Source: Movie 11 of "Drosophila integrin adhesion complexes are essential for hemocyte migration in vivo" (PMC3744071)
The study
The authors film hemocytes (fly immune cells) of the dorsal patches in living Drosophila pupae and use RNAi in hemocytes to test what adhesion-related proteins do in their migration and in their response to epithelial wounds.

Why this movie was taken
It is part of the wounding assay. Hemocytes express GFP under the hml driver (shown in grey) with, most likely, fermitin 1 (kindlin homologue) RNAi. The dorsal epithelium near the middle patch is wounded with a pulsed UV laser. Left panel: before wounding (10 time points); right panel: after (30 time points), apparently played one after the other. Frames are 2 min apart; printed clocks (h:min after pupa formation) run 03:09-03:27 and 03:29-04:27. The white circle in the right panel presumably marks the wound area. Confocal, 40x; scale bars 10 µm.

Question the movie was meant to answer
How do the shape, protrusions and movement of these hemocytes compare before and after a nearby wound?

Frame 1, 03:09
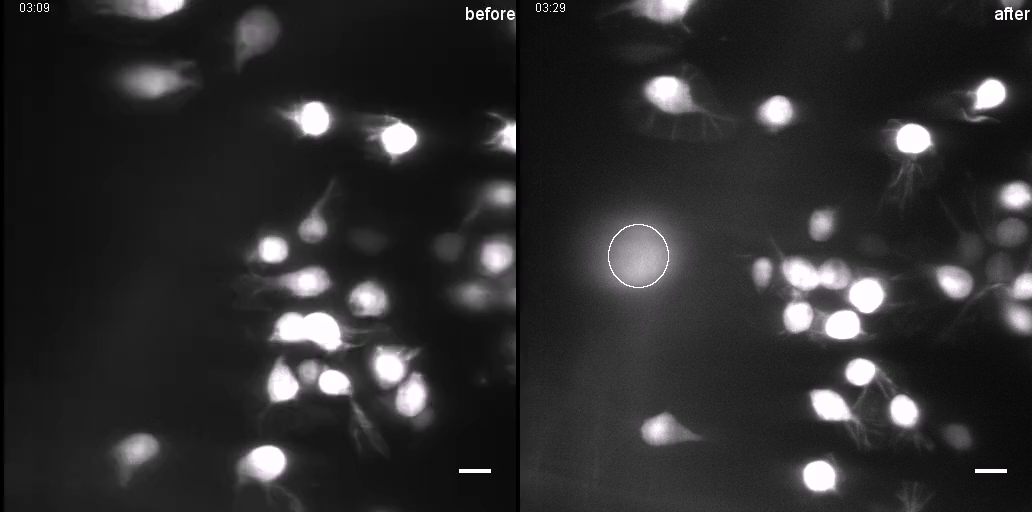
These hemocytes are the fly's macrophage-like blood cells, lying beneath the dorsal epidermis of a young pupa. In other work, cells of the larval sessile patches become motile and wound-responsive at this stage (PMC4194352), crawling on actin-rich lamellipodia that grip the substrate through integrins. Kindlin helps activate integrins and link them to actin; most likely its fly homologue fermitin 1 is depleted here, though flies also carry a second kindlin gene (PMC3655056). The knockdown asks whether hemocytes can still spread, move and turn toward damage. Hydrogen peroxide from injured epithelium attracts embryonic hemocytes, but the pupal cue had not been identified (PMC4194352).

Before wounding, at 03:09, the hemocytes sit mainly in a loose group to one side of a sparsely populated region. Cytoplasmic GFP fills their compact, rounded or teardrop bodies, and many extend thin, brushlike protrusions in differing directions, so the population shows no shared polarity. Thin lamellae may be hidden by the bright, thick cell bodies.

The companion panel, already at 03:29, shows the wound site as a hazy glow, probably damaged tissue, with no hemocytes inside the circle. One cell near it spreads a broad, ribbed lamella, while most others remain rounded with narrow protrusions. The cells' arrangement has changed between panels, suggesting movement in the interval, but stills cannot separate crawling from a shifted field.

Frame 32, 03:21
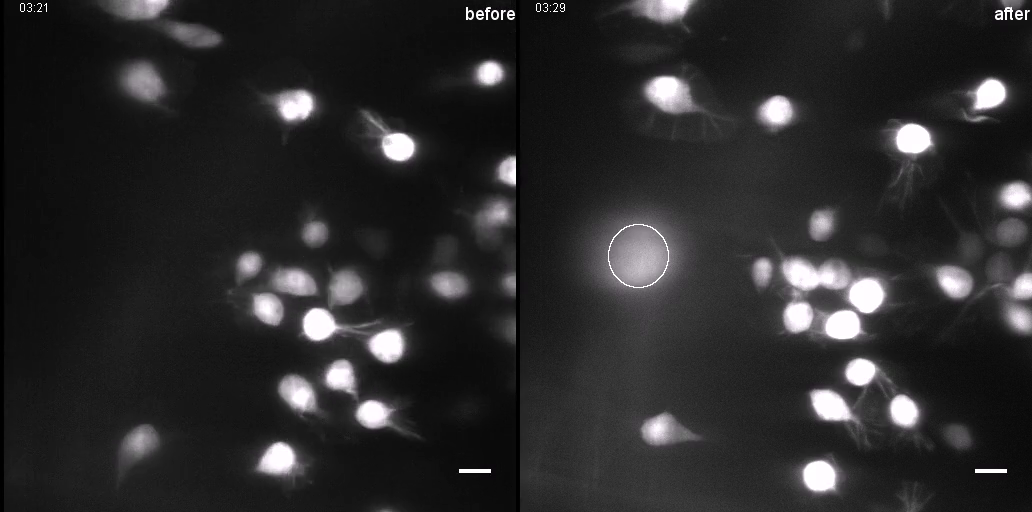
Before any wound, the hemocytes are already restless: they rebuild protrusions within a frame or two (2-4 min), while most bodies shift only about a cell diameter or less in 12 min. One bright cell at the edge of the group barely moves, yet its brush points toward a neighbour, withdraws, then regrows in a new direction. Actin probably keeps pushing out new extensions, but few hold long enough to pull the body along. Weak integrin anchorage from the knockdown could contribute, but unwounded control hemocytes in the same study move in steps of similar size (typically 1.6 µm per 2 min, against 1.8 µm here), so slow bodies may simply be normal for this stage.

Two touching cells separate, and others briefly span gaps to neighbours with fine processes. Embryonic hemocytes repel on contact (PMC4398973); whether these do is unclear. A single outlying cell travels farther, roughly 20 µm.

Neighbours move in different directions, so most of this is individual crawling. A slow shared drift of about 0.2 µm/min runs toward the sparsely populated region, from either dispersal or tissue shift. The group is already approaching its 03:29 arrangement, so much of the difference between panels predates the wound.

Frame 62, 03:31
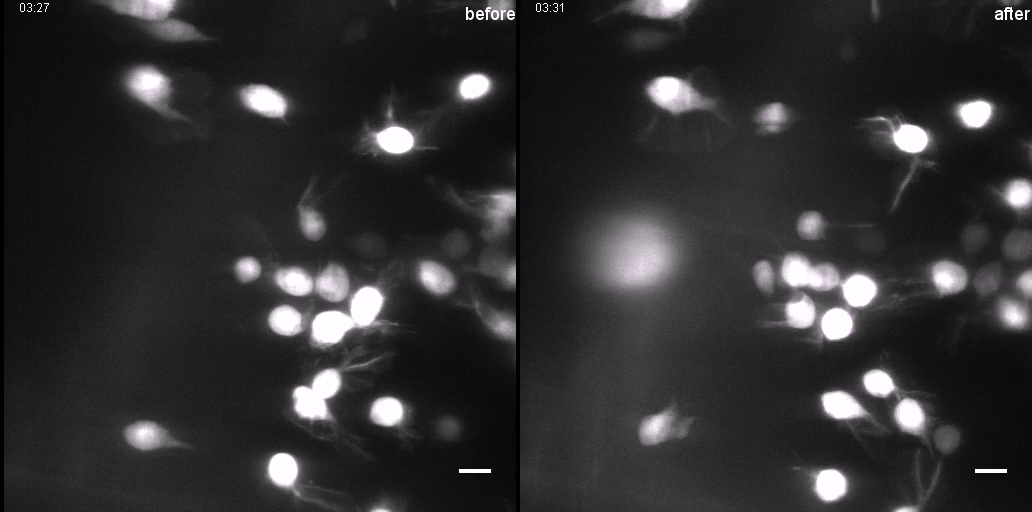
In the first two minutes after imaging resumes, the wound has not yet recruited hemocytes. The glow at the damaged epithelium widens and brightens, probably from injured tissue or debris, but the nearest group cells stay put and their processes still point in several directions, some away from the damage. Any chemical signal may not have reached them yet, or they may not have converted it into polarity.

The earlier note left open whether the broad lamella near the wound was a response. A fainter fan is already present at 03:27, so spreading began beforehand. By 03:29-03:31 the fan extends further along the wound-facing side, which could be early bias or ordinary remodelling.

Just before wounding, a hemocyte's process bridges to a neighbour and the two bodies come together by 03:27, so some protrusions may gain enough hold to pull, or the neighbour simply crawled in. A second pair meets at 03:27 and is apart by 03:29, consistent with contact repulsion. Overall brightening at 03:27 exaggerates the apparent gain in fine processes.

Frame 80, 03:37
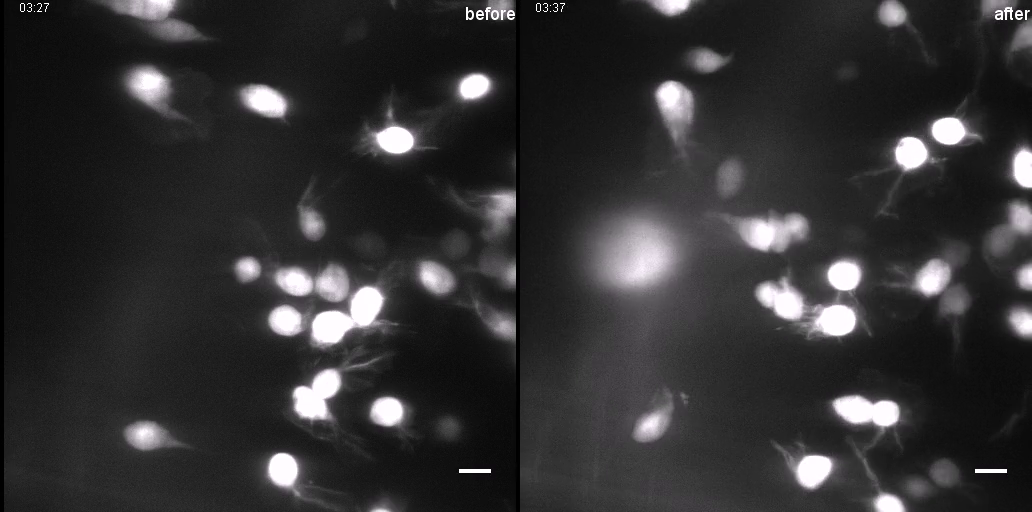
A subset of hemocytes is now closing on the wound, the first plausible sign of recruitment. One cell crawls roughly 20 µm toward the damage in these six minutes, fastest at first, then slowing before it arrives. Near the front of the group, two overlapping cells advance together, and by 03:37 a tapered process points toward the wound. A wound cue has probably biased Rac-driven actin growth in these cells, although the first cell was already drifting this way and earlier random excursions were of similar length.

The response is patchy. The two brightest group cells rebuild their brushes but shift less than a cell diameter, and a cell lower in the group moves away. The cell with the broad lamella draws its ribs together into a teardrop tapering toward the wound, with a faint sheet still spread beside the tip. Its body has advanced only about 3 µm, so the cell has turned toward the damage before gaining ground: polarity comes first and traction lags. Whichever protein is depleted, some cells can still travel, while others protrude without gaining ground, perhaps through weak traction or weak sensing. None has reached the wound glow.

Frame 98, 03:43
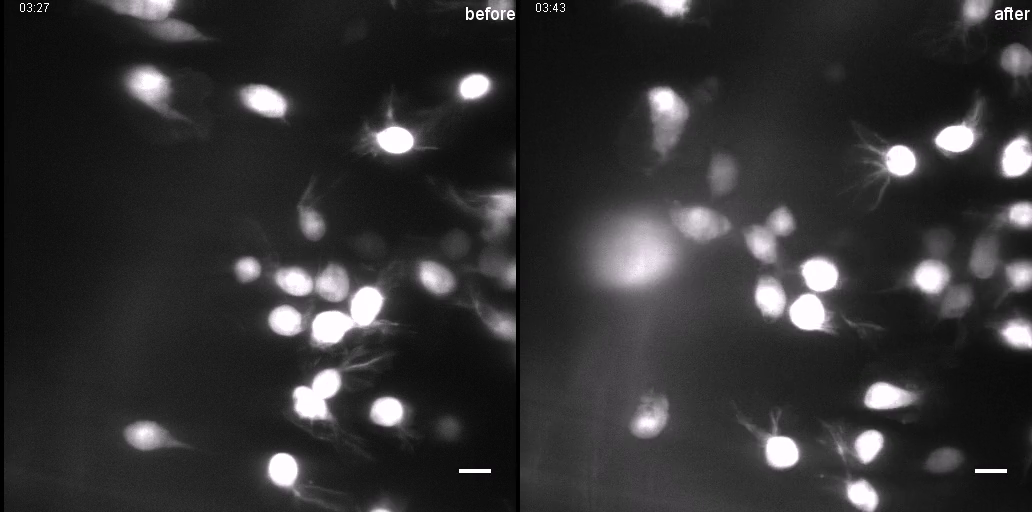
One hemocyte has now reached the edge of the damaged epithelium, the clearest recruitment so far, and it crawled there in a recognisable cycle. From the cluster at the group's front, which resolves into three cells rather than the two I described, the lead cell stretches its process toward the wound by 03:39. Its body follows by 03:41, and by 03:43 its rear has pulled in. It covers roughly 15-20 µm in six minutes, probably driven by actin growth in front and myosin contraction behind, so this cell evidently keeps enough grip to crawl. Its two companions stay behind.

The two brightest cells, nearly stationary earlier, also shift about a cell diameter woundward, with brushes left mostly on the far side. A lower cell advances with processes leading toward the damage.

Response remains uneven: the earlier leader has stalled, the other two cells near the wound scarcely advance, and a touching pair separates, one cell moving away from the wound.

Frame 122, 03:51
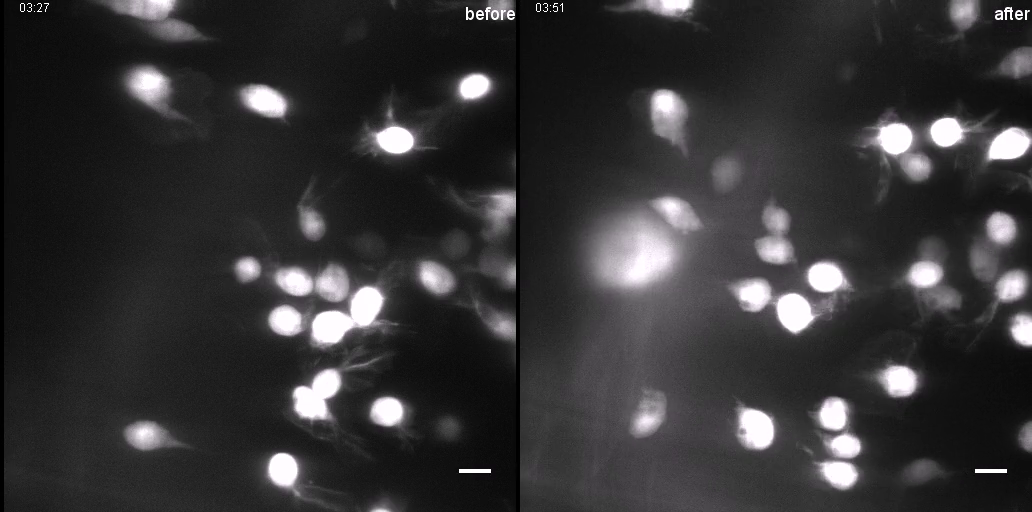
Recruitment continues, but slowly and in only a few hemocytes. The first arrival no longer crawls freely: it slides about 8 µm along the edge of the damaged epithelium and settles there, tapered with its tail pointing away, probably held by debris or a local cue. Engulfment cannot be judged beneath the glow.

The most convincing new mover is a cell in the lower group. It loses its woundward processes, advances about 10 µm, mostly by 03:47, while drawing out a long process behind it, then rounds up as that process disappears, consistent with rear retraction.

Its neighbours show why the response stays weak. The two brightest cells regrow a broad, ribbed brush on the side away from the wound by 03:49, and it largely collapses by 03:51. Such brushes are therefore not just trailing remnants. Another cell extends long processes woundward, yet shifts sideways. Protrusion seems poorly coupled to traction or direction, but a control is needed to blame the knockdown.

A cell appearing in the lower group probably rose into focus.

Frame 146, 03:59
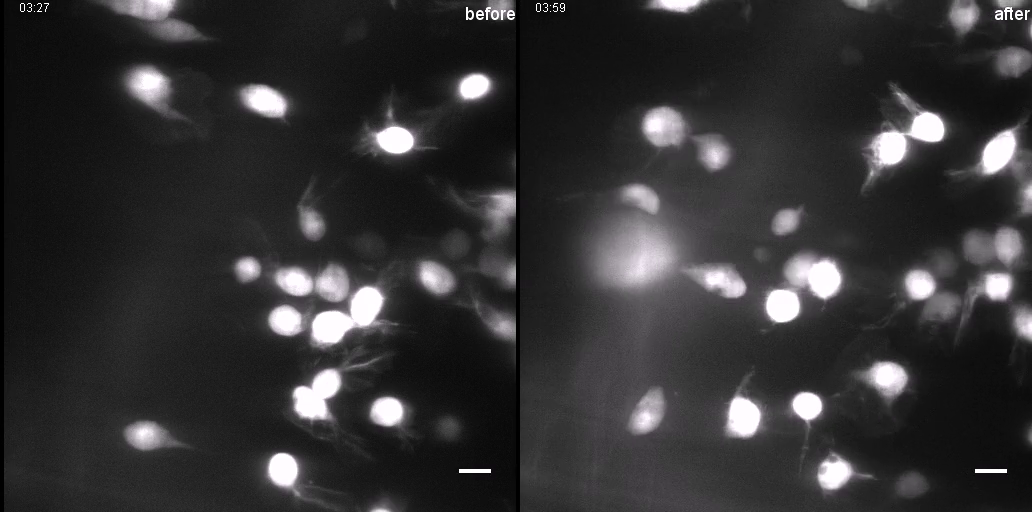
A second hemocyte makes contact with the wound margin by the same cycle as the first: protrude, then haul the body. The front-most group cell sharpens a woundward process by 03:53 and lengthens it until it reaches the edge of the glow by 03:57, while its body creeps only 1-2 µm per frame. Once contact is made the body advances about 5 µm in one frame, half of its 10 µm total, so here protrusion is coupled to traction, probably because adhesions hold while the rear contracts.

I called the first arrival settled too soon: it resumes crawling around the margin, about 11 µm, bent along the edge and speeding up to 5 µm per frame, with a thin process ahead of it by 03:59. That suggests guidance by the damaged border, though a tether is possible.

Elsewhere, the cell that had spread the broad lamella near the wound creeps about 5 µm closer. One lower-group cell moves woundward and leaves a thin tail, while another spreads a broad, faint lamella with little advance. The two brightest cells lose most of their brushes yet scarcely move. Two cells vanish or shrink and dim, probably leaving focus; a blurred newcomer's jump of nearly 20 µm in two minutes suggests passive transport in hemolymph. Recruitment thus remains confined to a few cells.

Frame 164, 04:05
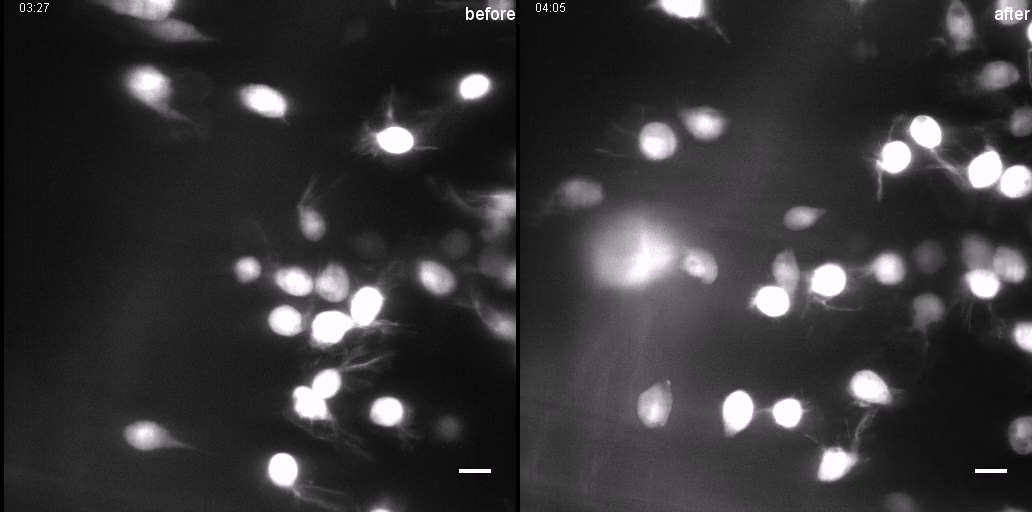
The wound does not hold every hemocyte it attracts. The first arrival leaves the margin at a steady crawl of about 5, 8 and 6 µm in successive frames, heading to the side away from the main group with fine processes ahead of it. Border guidance, which I suggested earlier, now looks temporary, and a firm tether unlikely. It may have lost the gradient or finished a brief contact; what it did at the wound cannot be seen.

The second arrival instead shortens its process as its body pulls in about 9 µm to the glow. It contains a dark spot, but a vacuole or phagosome is only a guess. The cell that earlier spread the broad lamella creeps another 5 µm woundward.

Deeper in the group, one cell keeps processes on its woundward side while nearly stationary, then jumps about 10 µm toward the damage between 04:03 and 04:05, as if traction engaged late. Yet a smaller cell extends a process away from the wound and follows it, and the earlier leader, which had stalled short of the margin, now retreats about 10 µm. Motility therefore persists with weak shared direction, while the brightest cells rebuild brushes and barely move.

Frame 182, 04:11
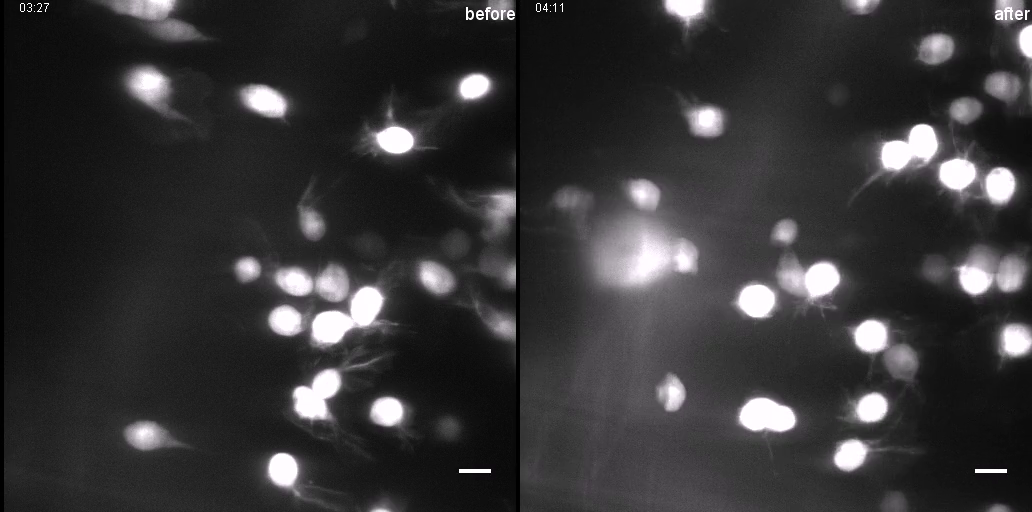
A third hemocyte is reaching the wound, from the side opposite the lower group, and it is the cell that spread the broad lamella when imaging resumed. It had already tapered toward the damage by 03:37, but its body crept only about 15 µm in the next half hour. Now it tapers again by 04:07 and its body follows, about 5, 5 and 8 µm per frame, roughly 17 µm in six minutes. This looks like a long-biased cell whose traction has finally engaged, probably with renewed actin growth at the wound-facing end, rather than a fresh turn. The second arrival edges a further 5 µm into the glow, while the first, which had left, slows.

The group still gets mixed instructions. One cell closes on a bright neighbour, touches it by 04:09 with a brush spread away from both neighbour and wound, then jumps about 15 µm in the brush's direction by 04:11. That fits contact repulsion overriding the wound cue. Yet a lower pair, linked by a fine process at 04:05, comes together and stays touching at 04:11, so contact need not repel at once.

Three bright cells present only at 04:07 were probably carried through by hemolymph.

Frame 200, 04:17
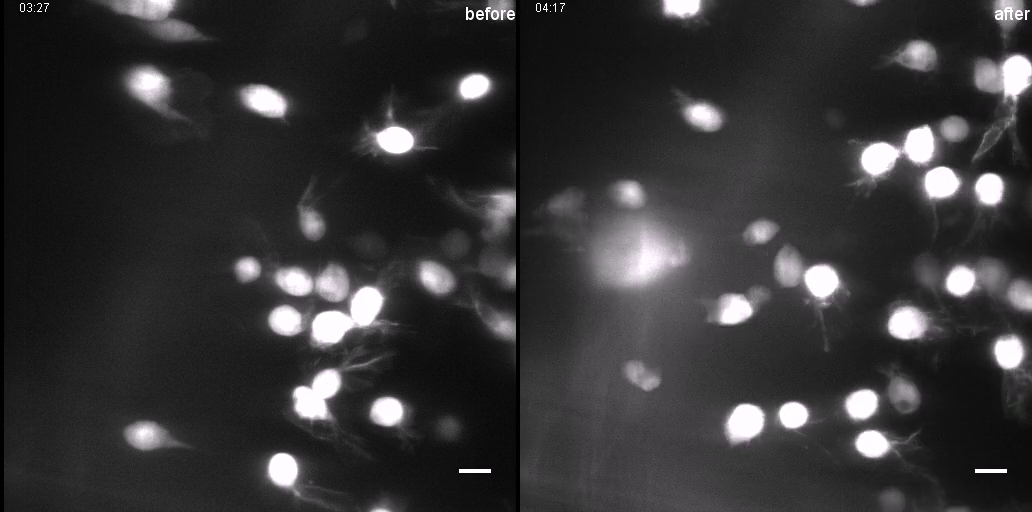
Hemocytes at the front of the group keep closing on the wound, while cells deeper in are steered more by their neighbours. Two front cells gain about 7-8 µm woundward at an even pace, one ending with processes on its leading side. A cell beyond the lower group creeps, then advances about 6 µm between 04:15 and 04:17 as it dims; its deep cleft could be a vacuole or fold. At the wound, the third arrival slides about 4 µm along the margin and stalls, and the second blurs into the glow, so uptake of debris remains unseen.

The lower pair that stayed in contact now separates: by 04:13 the smaller cell has a process facing away from its partner, by 04:15 the bodies barely touch, and by 04:17 they are clearly apart. Four to six minutes of contact is close to the roughly 4 min from lamella overlap to separation in colliding embryonic hemocytes (PMC4398973), so this fits ordinary contact repulsion. Another touching pair also parts, its brighter cell moving about 11 µm away from the wound behind fresh processes.

One bright cell extends a process of roughly 13 µm yet hardly moves, so protrusion without effective traction persists alongside competent crawling.

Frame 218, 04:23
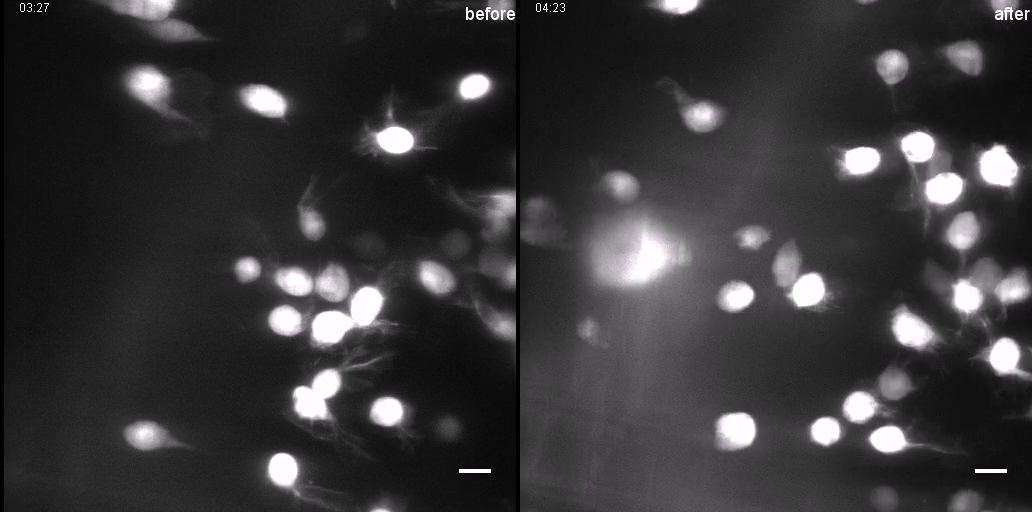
Vigorous crawling dominates this interval, but little of it brings cells to the wound. The strongest mover, a bright cell at the group's far edge, had a long forked process at 04:17. Its body then travels about 29 µm the same way, with shrinking steps each frame, ending rounded with short spikes. A neighbour likewise follows its process for about 16 µm, brushing past a stationary cell. These protrusions evidently bear traction, probably with rear contraction. Both paths run about 50 degrees off the wound direction, so the cells end roughly 16 and 11 µm closer but still about 100 µm away; that far out, a damage cue need not be involved.

Other cells remain poorly coupled. One grows a process of nearly 20 µm, loses it within a frame, and shifts about 6 µm woundward, sideways to that process. The bright cell I called nearly immobile despite its process now shifts about 5 µm, so traction can engage late.

In the lower group, a cell moves 11 µm away from the wound to its neighbours, and one of these then moves off with a fresh process leading, perhaps through repulsion. The clefted cell passes obliquely beside the wound at 7 µm per frame, leaving focus.

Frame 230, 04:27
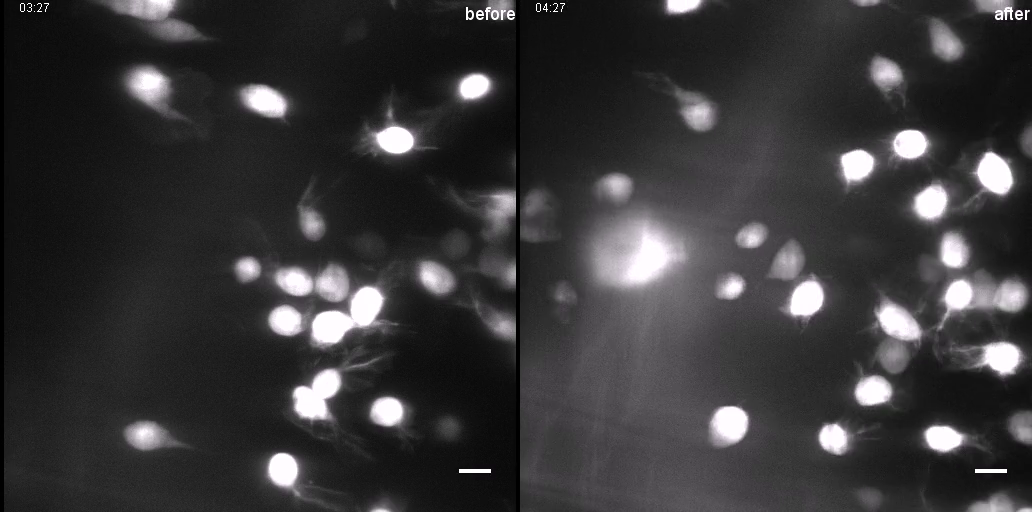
An hour after wounding, the hemocytes still crawl vigorously, but no new cell joins the wound. The third arrival stays beside the damage, the first drifts farther off and dims, and the dim cell I saw leaving focus keeps moving past the far side, about 13 µm in four minutes, without stopping.

Deeper in the group, traction seems to follow protrusion, whatever its direction. In the lower group, one cell follows its long process about 17 µm away from the wound, while its two touching neighbours part, probably through contact repulsion. Another cell first raises a spiky woundward front, then moves about 4 µm that way.

A bright cell nearby swings its protrusion to the wound-facing side within two minutes, building a brush of roughly 15 µm, yet its body barely shifts.

So these knockdown cells, most likely lacking fermitin 1, retain actin-driven protrusion and crawling, but show weak shared polarity toward damage. The study's control recording is also sparse, with about two hemocytes reaching its wound in an hour, so this movie alone does not show that kindlin loss weakens recruitment.

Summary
Hemocytes crawl by extending actin-rich protrusions, gripping the substrate through integrins and pulling the body after them. Kindlin supports integrin grip, and its fly homologue fermitin 1 is most likely depleted here. Before wounding (03:09-03:27), hemocytes already rebuild brushlike protrusions within 2-4 min, pointing in many directions, and most move little. Immediately after wounding (03:29-03:31), no recruitment is visible. By 03:37 a few cells move or taper woundward, probably because a damage signal biases their protrusion. One reaches the margin by 03:43. A second touches it with a process at 03:57, then pulls its body in. A third, the cell that spread a broad lamella at 03:29 and tapered woundward by 03:37, creeps in slowly and arrives only around 04:11. These cells show protrusion, body advance and, in some, rear retraction. The first arrival leaves by 04:05. Deeper in the group, many cells follow protrusions pointing elsewhere or separate from neighbours, and the brightest often protrude without advancing. At 04:27 they still crawl, but recruitment remains sparse.

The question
The movie answers partly. In both periods, most hemocytes have compact, rounded or teardrop bodies with narrow, short-lived protrusions; broad lamellae are rare and one is already present at 03:27. The typical step is about 1.8 µm per 2 min before and after wounding, but steps above 5 µm rise from about 4% to 8-12%. Movement toward the wound site averages about 0.2 µm/min already before wounding, from dispersal or tissue shift, and about 0.4 µm/min in the first 20 min after, so the wound adds a modest bias carried by a minority. The study's control recording is similar in pace, and there too only about two cells reach the wound in an hour, the first about 6-8 min after imaging resumes against 14 min here. The zyxin RNAi recording gathers more. With one wound per genotype and different starting distances, neither weak recruitment nor poor spreading can be assigned to the knockdown from this movie. Reviewed work does report impaired migration, but intact turning toward wounds, when integrin-complex components are lost (PMC4194352), which would fit cells that polarise before they gain ground.

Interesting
First, protrusion and traction are separable: bright cells build large brushes yet barely move (03:49-03:51, 04:27), others advance suddenly after a delay (04:03-04:05), and the third arrival points at the wound by 03:37 but needs another half hour to get there. Adhesions may engage intermittently. The mismatch is clear, the cause a guess. Imaging actin with tagged talin or integrin, in control and knockdown cells, would test whether adhesions form before each advance.

Second, the first arrival skirts the margin and leaves (by 04:05), while the third stays beside it through 04:27. In the control recording a cell also travels around the margin to the far side, so this need not be a knockdown effect; it could reflect lost gradient sensing or a finished task. Tracking many arrivals with labelled debris and a hydrogen peroxide sensor could distinguish these.

Third, touching cells often separate, one pair after 4-6 min of contact (04:09-04:17), close to the roughly 4 min of embryonic contact repulsion (PMC4398973). Repulsion may compete with the wound cue; I am moderately sure, since chance crossings are possible. Comparing collision angles with simulated random encounters, and imaging microtubules during contact, would test it.

